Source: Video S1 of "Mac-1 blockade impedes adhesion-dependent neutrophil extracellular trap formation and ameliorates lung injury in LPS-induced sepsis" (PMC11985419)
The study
The authors isolate neutrophils from human blood, let them attach to endothelial cells or to a surface coated with the adhesion protein ICAM-1, and test how adhesion and different stimuli affect the release of neutrophil extracellular traps (NETs, meshworks of extracellular DNA).

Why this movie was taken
It is the no-stimulus condition in a series whose other movies use PMA, LPS or LTA. Neutrophils sit on ICAM-1-coated glass and nothing is added to stimulate them. Single panel: fluorescence overlaid on what appears to be a transmitted-light image (yellowish background). Hoechst 33342 (blue) labels nuclei; Sytox green (green), a dye that does not cross intact membranes, labels extracellular DNA. Live imaging at 5 min intervals for 4 h; the file repeats frames, and no clock is printed. Scale bar 50 µm.

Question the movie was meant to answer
How do neutrophils attached to ICAM-1 behave over 4 h without a stimulus, and does their DNA staining change?

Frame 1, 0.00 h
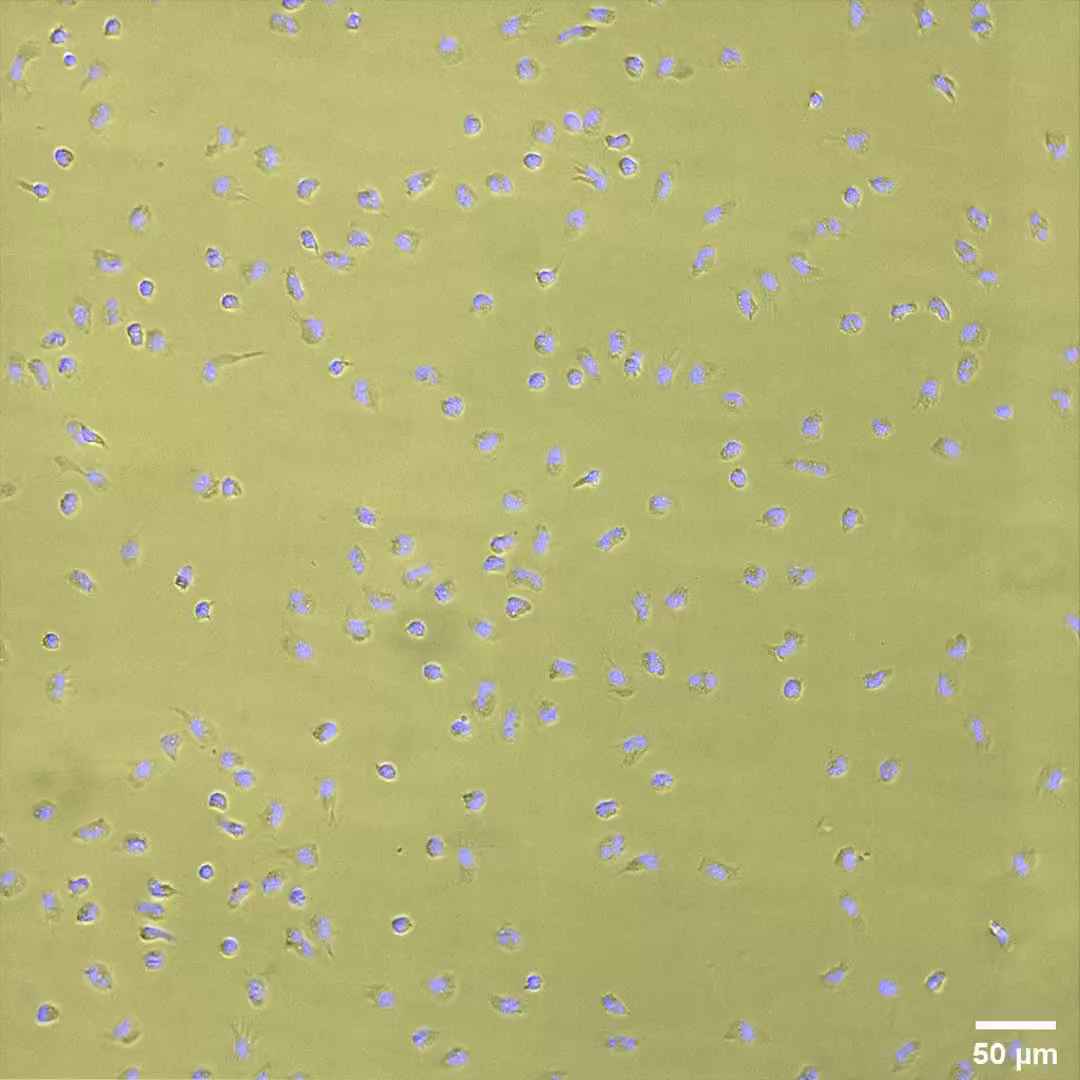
Human neutrophils have settled on glass coated with ICAM-1, the endothelial protein that their β2 integrins LFA-1 and Mac-1 bind when they leave the bloodstream. In other work, integrin engagement couples the actin cortex to the surface, so the cell can flatten and crawl, and it can also prime the cell for a second stimulus. That second stimulus is withheld here, so the experiment asks whether adhesion alone pushes neutrophils toward releasing NETs. In NET release, chromatin decondenses, the nuclear lobes merge and DNA escapes through a ruptured membrane. Hoechst enters living cells and reports nuclear shape, whereas Sytox should light up only DNA that is outside the cell or behind a leaky membrane.

The population starts intact and already adherent. Many neutrophils have spread into thin, granular, irregular bodies, and some trail tapered tails or fine fibres that look like retraction fibres, suggesting they were polarised or crawling, though one frame cannot show movement. Others remain round with bright edges, probably less firmly spread. Hoechst-stained nuclei are compact, several visibly lobed or elongated, as expected of segmented neutrophil nuclei. No clear Sytox signal or DNA cloud is evident, so membranes appear sealed and chromatin is still contained.

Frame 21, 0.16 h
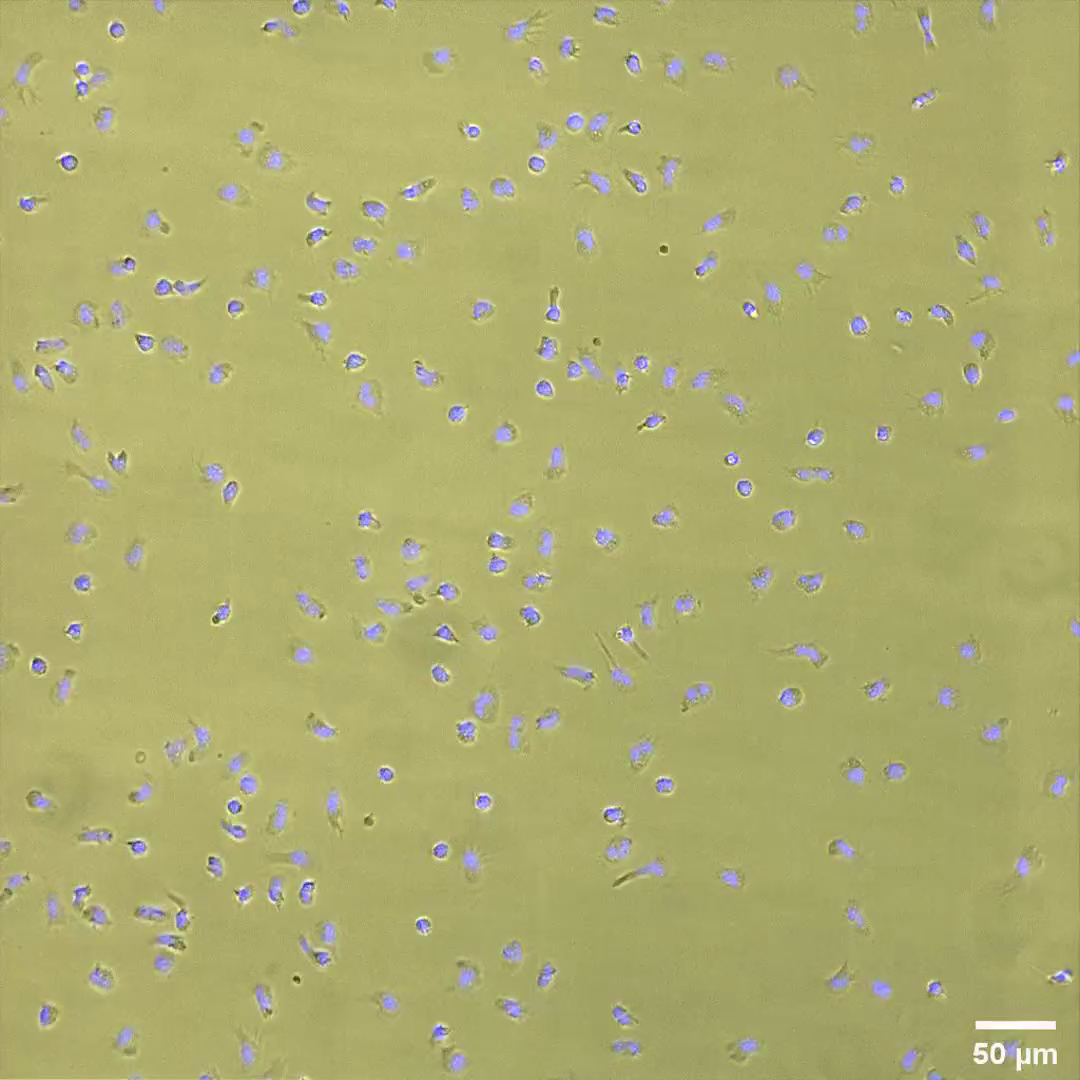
The adhered neutrophils are crawling, which confirms that the tapered tails in the first note belonged to motile cells. Near the middle of the field, one tailed neutrophil first stretched a long, thin rear process behind its advancing body. By the next time point it had probably moved on with only a short tail, covering roughly 50 µm in about 10 min. Another neutrophil below it drew out a long trailing strand that persists. Many neighbours only reshaped their edges or barely moved; a small shift shared by the whole field is stage drift.

The long tails suggest that the front, presumably driven by actin polymerisation, advances faster than integrin bonds to ICAM-1 release at the rear, until myosin contraction pulls the tail in. Residual activation from isolation could contribute to this motility.

Hoechst-stained nuclei stay compact and no clear Sytox signal has appeared, so adhesion and crawling have not produced detectable membrane rupture or NETs in this brief interval.

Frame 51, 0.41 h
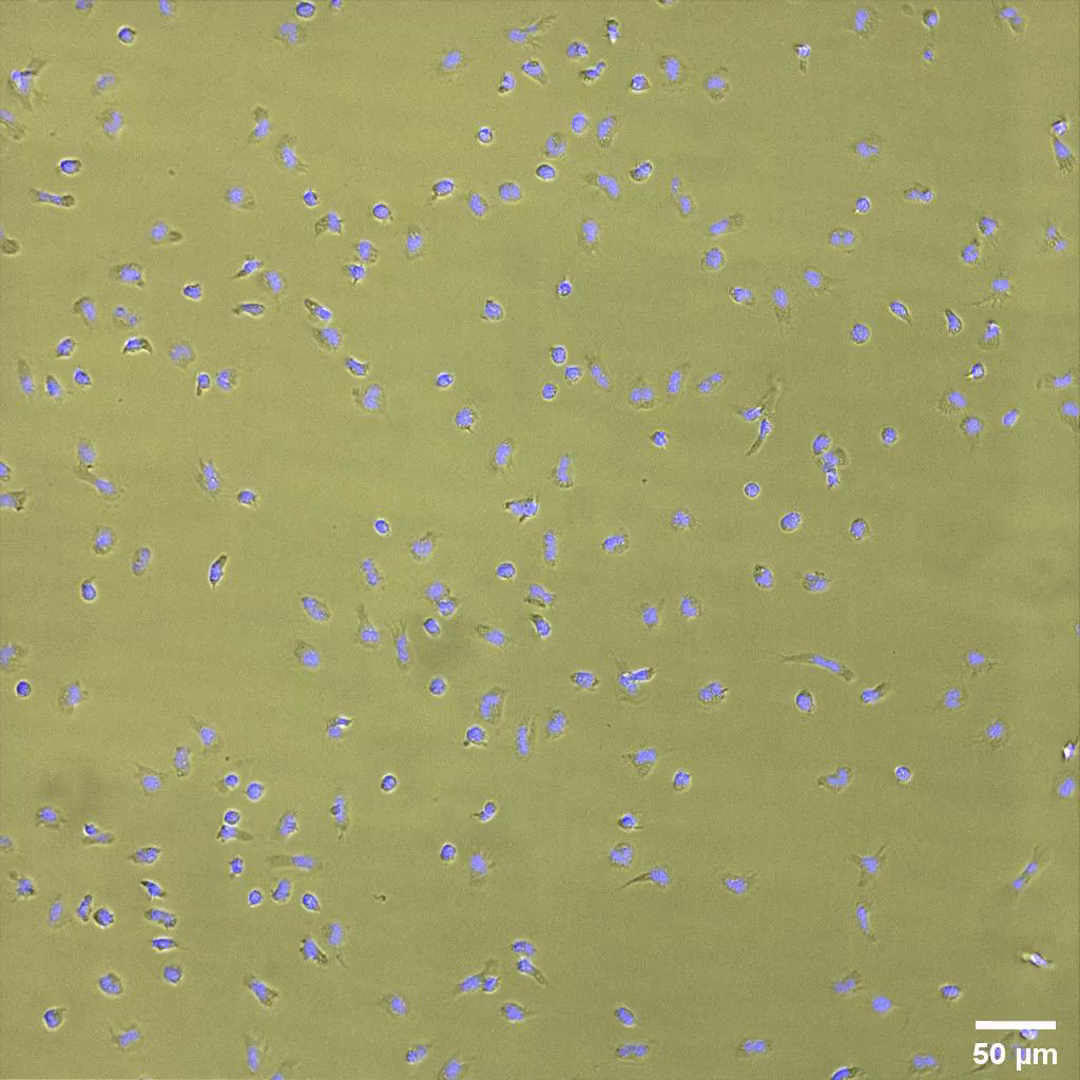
Two behaviours now separate on the same ICAM-1 surface: some neutrophils keep crawling, while many well-spread ones hold position and only rework their edges, so adhesion does not set one uniform state. In the right half of the field, a tailed cell lengthened from roughly 35 to nearly 50 µm because its front advanced while its tail tip stayed almost fixed. Its Hoechst-stained nucleus stretched along the same axis, showing how readily the segmented nucleus deforms. The long strand noted earlier persisted, shortened, then was no longer visible, consistent with slow rear release. That cell now touches or overlaps a neighbour.

Other crawlers have gathered in small contact groups, and two strongly elongated cells appear where none lay before. Random encounters could explain this; chemical attraction is possible but not shown. In the lower left, a small unstained body about 5 µm across, perhaps a red cell or debris, drifted onto a spread neutrophil and stuck to its side, so resting adherent cells still capture loose material.

No Sytox signal or spreading chromatin accompanies these changes. The stretched nuclei therefore probably reflect mechanical strain during migration rather than early NET release.

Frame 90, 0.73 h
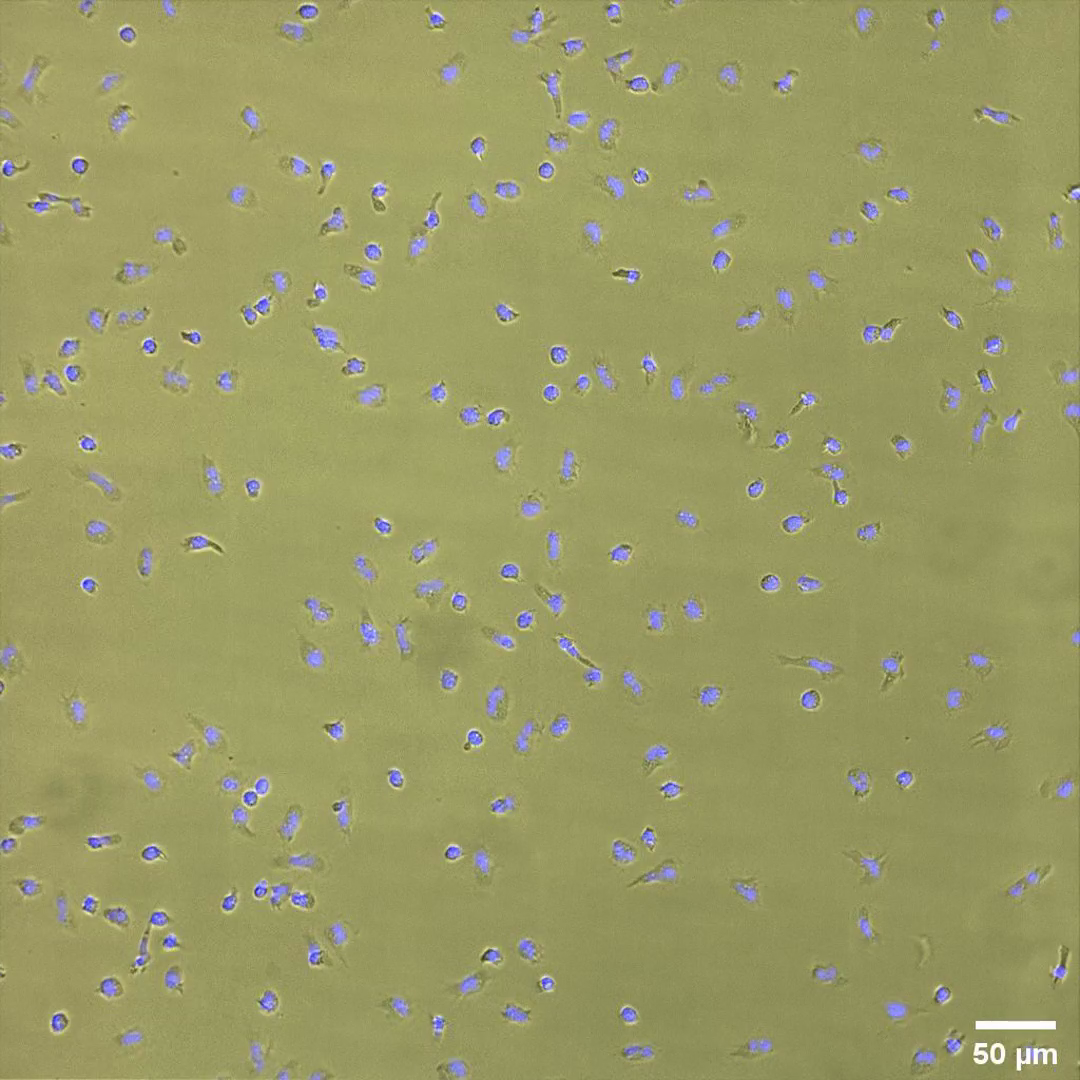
The contacts between neutrophils are mostly brief encounters. The two elongated cells that lay across each other right of centre separate, and one or more crawlers leave while a thin, granular remnant lingers beside a spread neighbour, probably a tail or retraction fibres still bound to ICAM-1. Nearer the centre, a bright-edged crawler leaves a flattened cell that stays in place with its nucleus intact. This weakens the idea of attraction-driven clustering and favours chance collisions, although new contacts also form, including a stretched cell whose long process reaches a rounded neighbour.

The strongly elongated cell described earlier has made little headway. It remains about 40 µm long while its tail end broadens, so adhesions at both ends may now oppose each other and hold it in place.

Hoechst-stained nuclei deform but stay contained, and no Sytox signal appears. After more than 40 minutes, neither crawling nor repeated contact has caused detectable membrane rupture or NET release.

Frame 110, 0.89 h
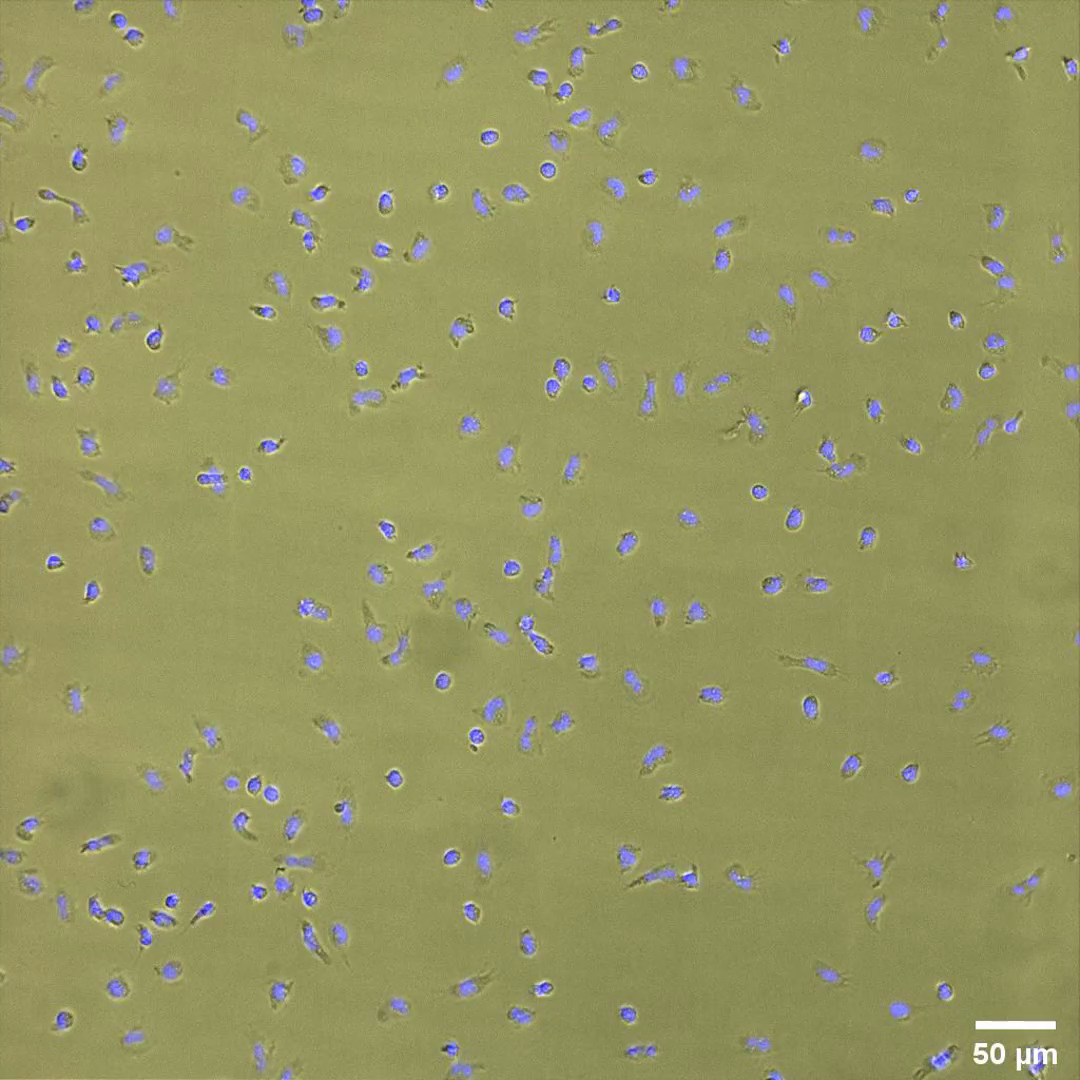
Crawling neutrophils keep using spread neighbours as temporary stops, and one departure shows how adhesion limits their escape. In the upper left, a crawler pulled away from a flattened cell, with a thin strand of roughly 30 µm still joining them. By the next time point the strand had gone and the crawler had moved on. The strand was probably the crawler's tail, held by ICAM-1 or by the neighbour, until contraction and bond release freed it. Nearby, another crawler now lies across a spread cell, while a new contact has formed lower in the field at the end of a long stationary cell. Continued turnover supports chance encounters over stable clustering.

In the lower left, a stationary neutrophil changes in another way: its two nuclear lobes draw together into a single round body about 7 µm wide, with Hoechst still contained. Loss of lobes can mark early NET formation or apoptosis, but rounding of an intact cell could do it too.

Right of centre, one tailed neutrophil has become compact with a very bright spot that persists. Strong refraction as it rounds up could explain this, but local Sytox entry cannot be excluded. No DNA cloud spreads from any cell, so NET release remains undetected.

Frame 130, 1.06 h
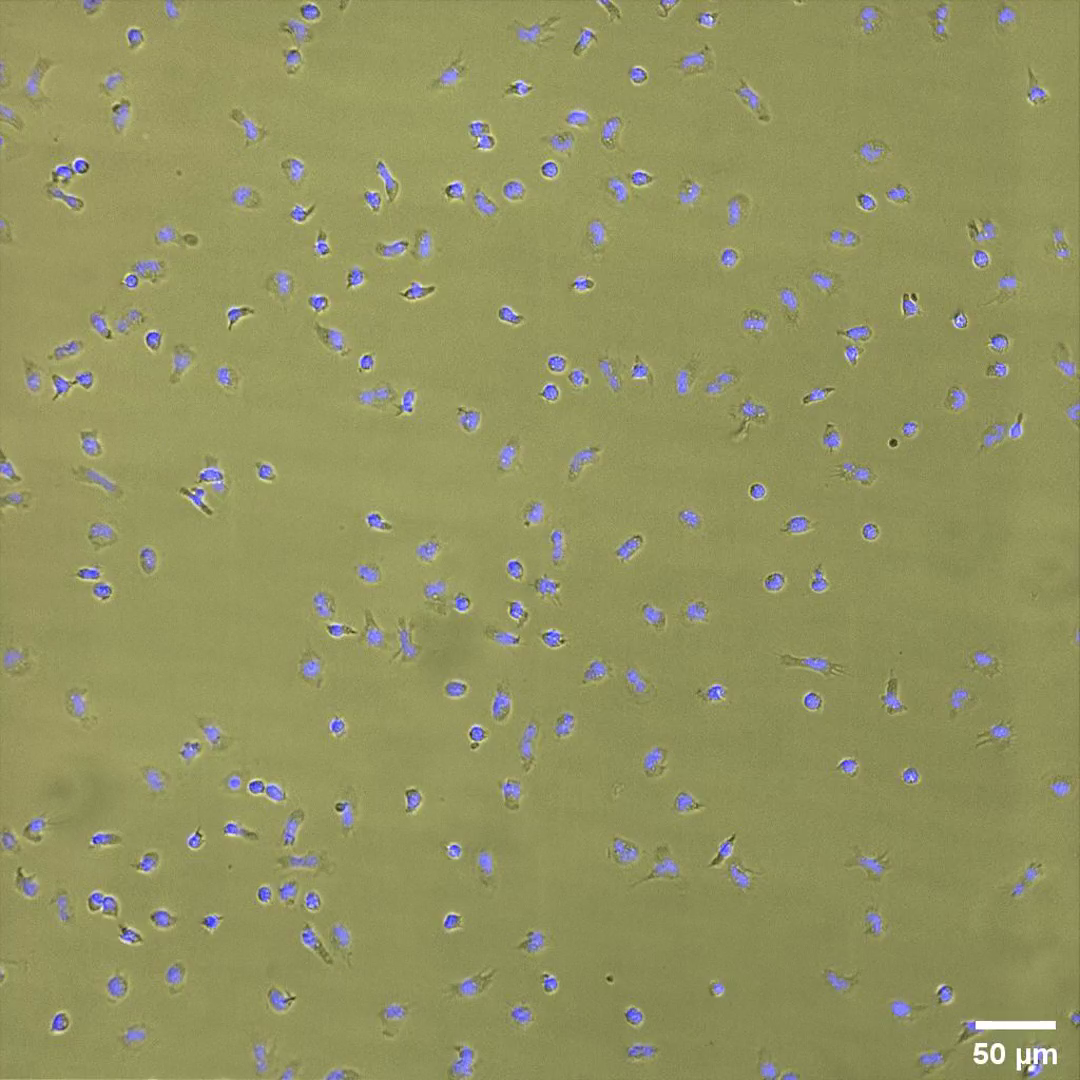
Contacts between neutrophils keep dissolving as crawlers repolarise, and the flattened partners also reshape. At the end of the long, spread cell low in the field, where the last note recorded a new contact, the crawler has pulled away. It probably moved 25–30 µm in 10 min to lie beside another spread cell. The cell it left drew in to a shorter, roughly triangular body with fine extensions, and its Hoechst-stained nucleus became less elongated but stayed contained. Release of some ICAM-1 bonds and cortical contraction could explain this recoil. In the lower left, a spread neutrophil elongated, then probably became the small, rounded cell at the same site, so spreading is reversible.

By contrast, the spindle-shaped cell right of centre remains anchored at about 45 µm.

The very bright spot was gone by the next time point, and an elongated crawler now lies nearby. This favours transient refraction over Sytox entry. With no lasting Sytox signal or DNA cloud, adhesion alone has produced no detectable NET release after one hour.

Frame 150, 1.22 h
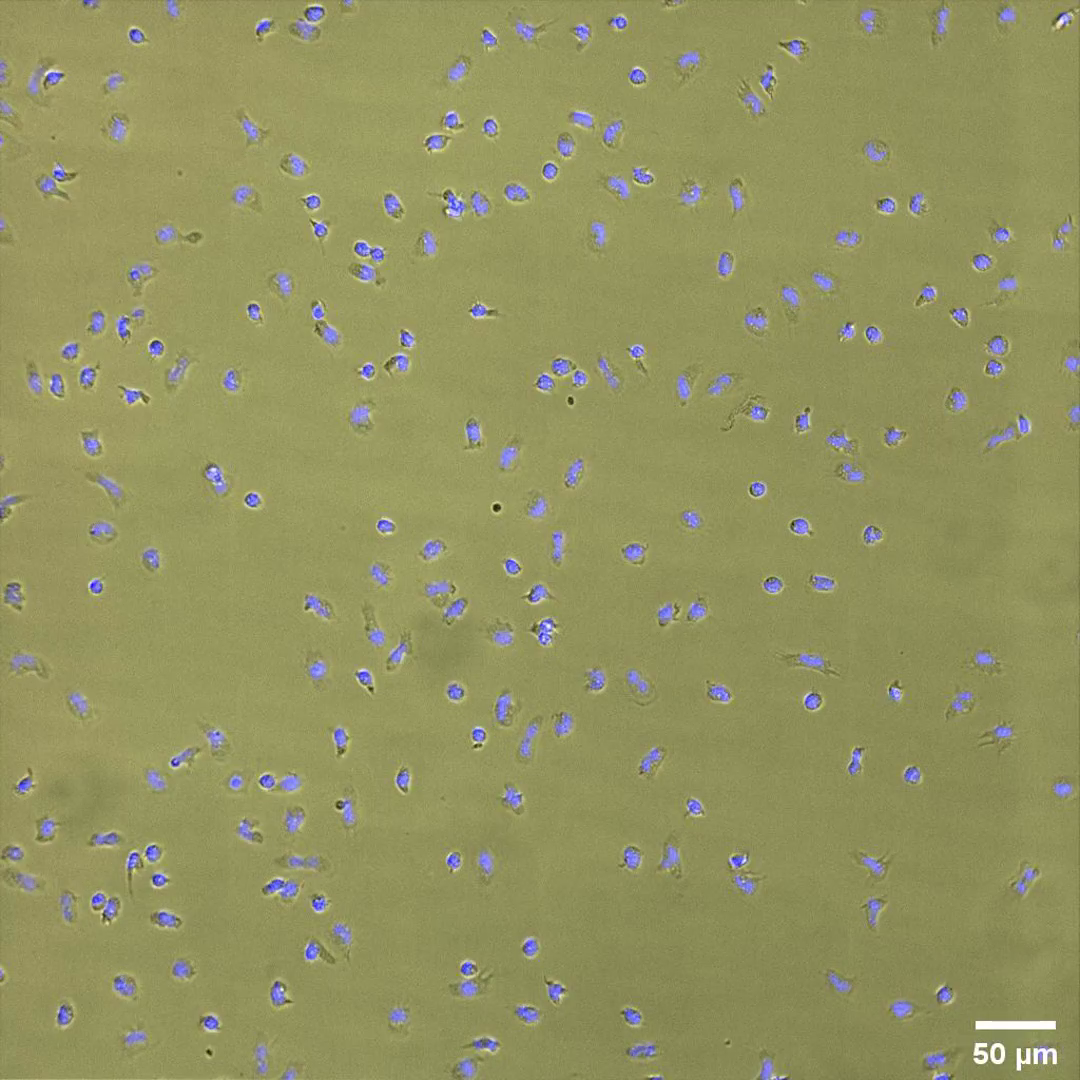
Crawling neutrophils keep leaving spread partners, and those partners again contract. Left of centre, a crawler first slid across a broad neutrophil with an elongated nucleus, then left within about 5 min. The broad cell drew in to a rounder body with a more compact, contained nucleus. This second example supports recoil after contact, perhaps because the crawler disturbed its ICAM-1 bonds or triggered cortical contraction, though coincidence is possible.

Contacts vary in duration. A trio of mostly rounded cells near the centre rearranged but stayed together. In the lower right, a crawler remained with its spread partner and rounded up against it. Two tight, bright-edged groups also formed, one above and one below the trio. Chance collisions could produce these, but local attraction remains possible.

The anchored spindle cell is still about 40 µm long, so its adhesions are stable. Pale glints in the tight groups are probably refraction from crowded cell edges; no clear Sytox signal or DNA cloud indicates NET release.

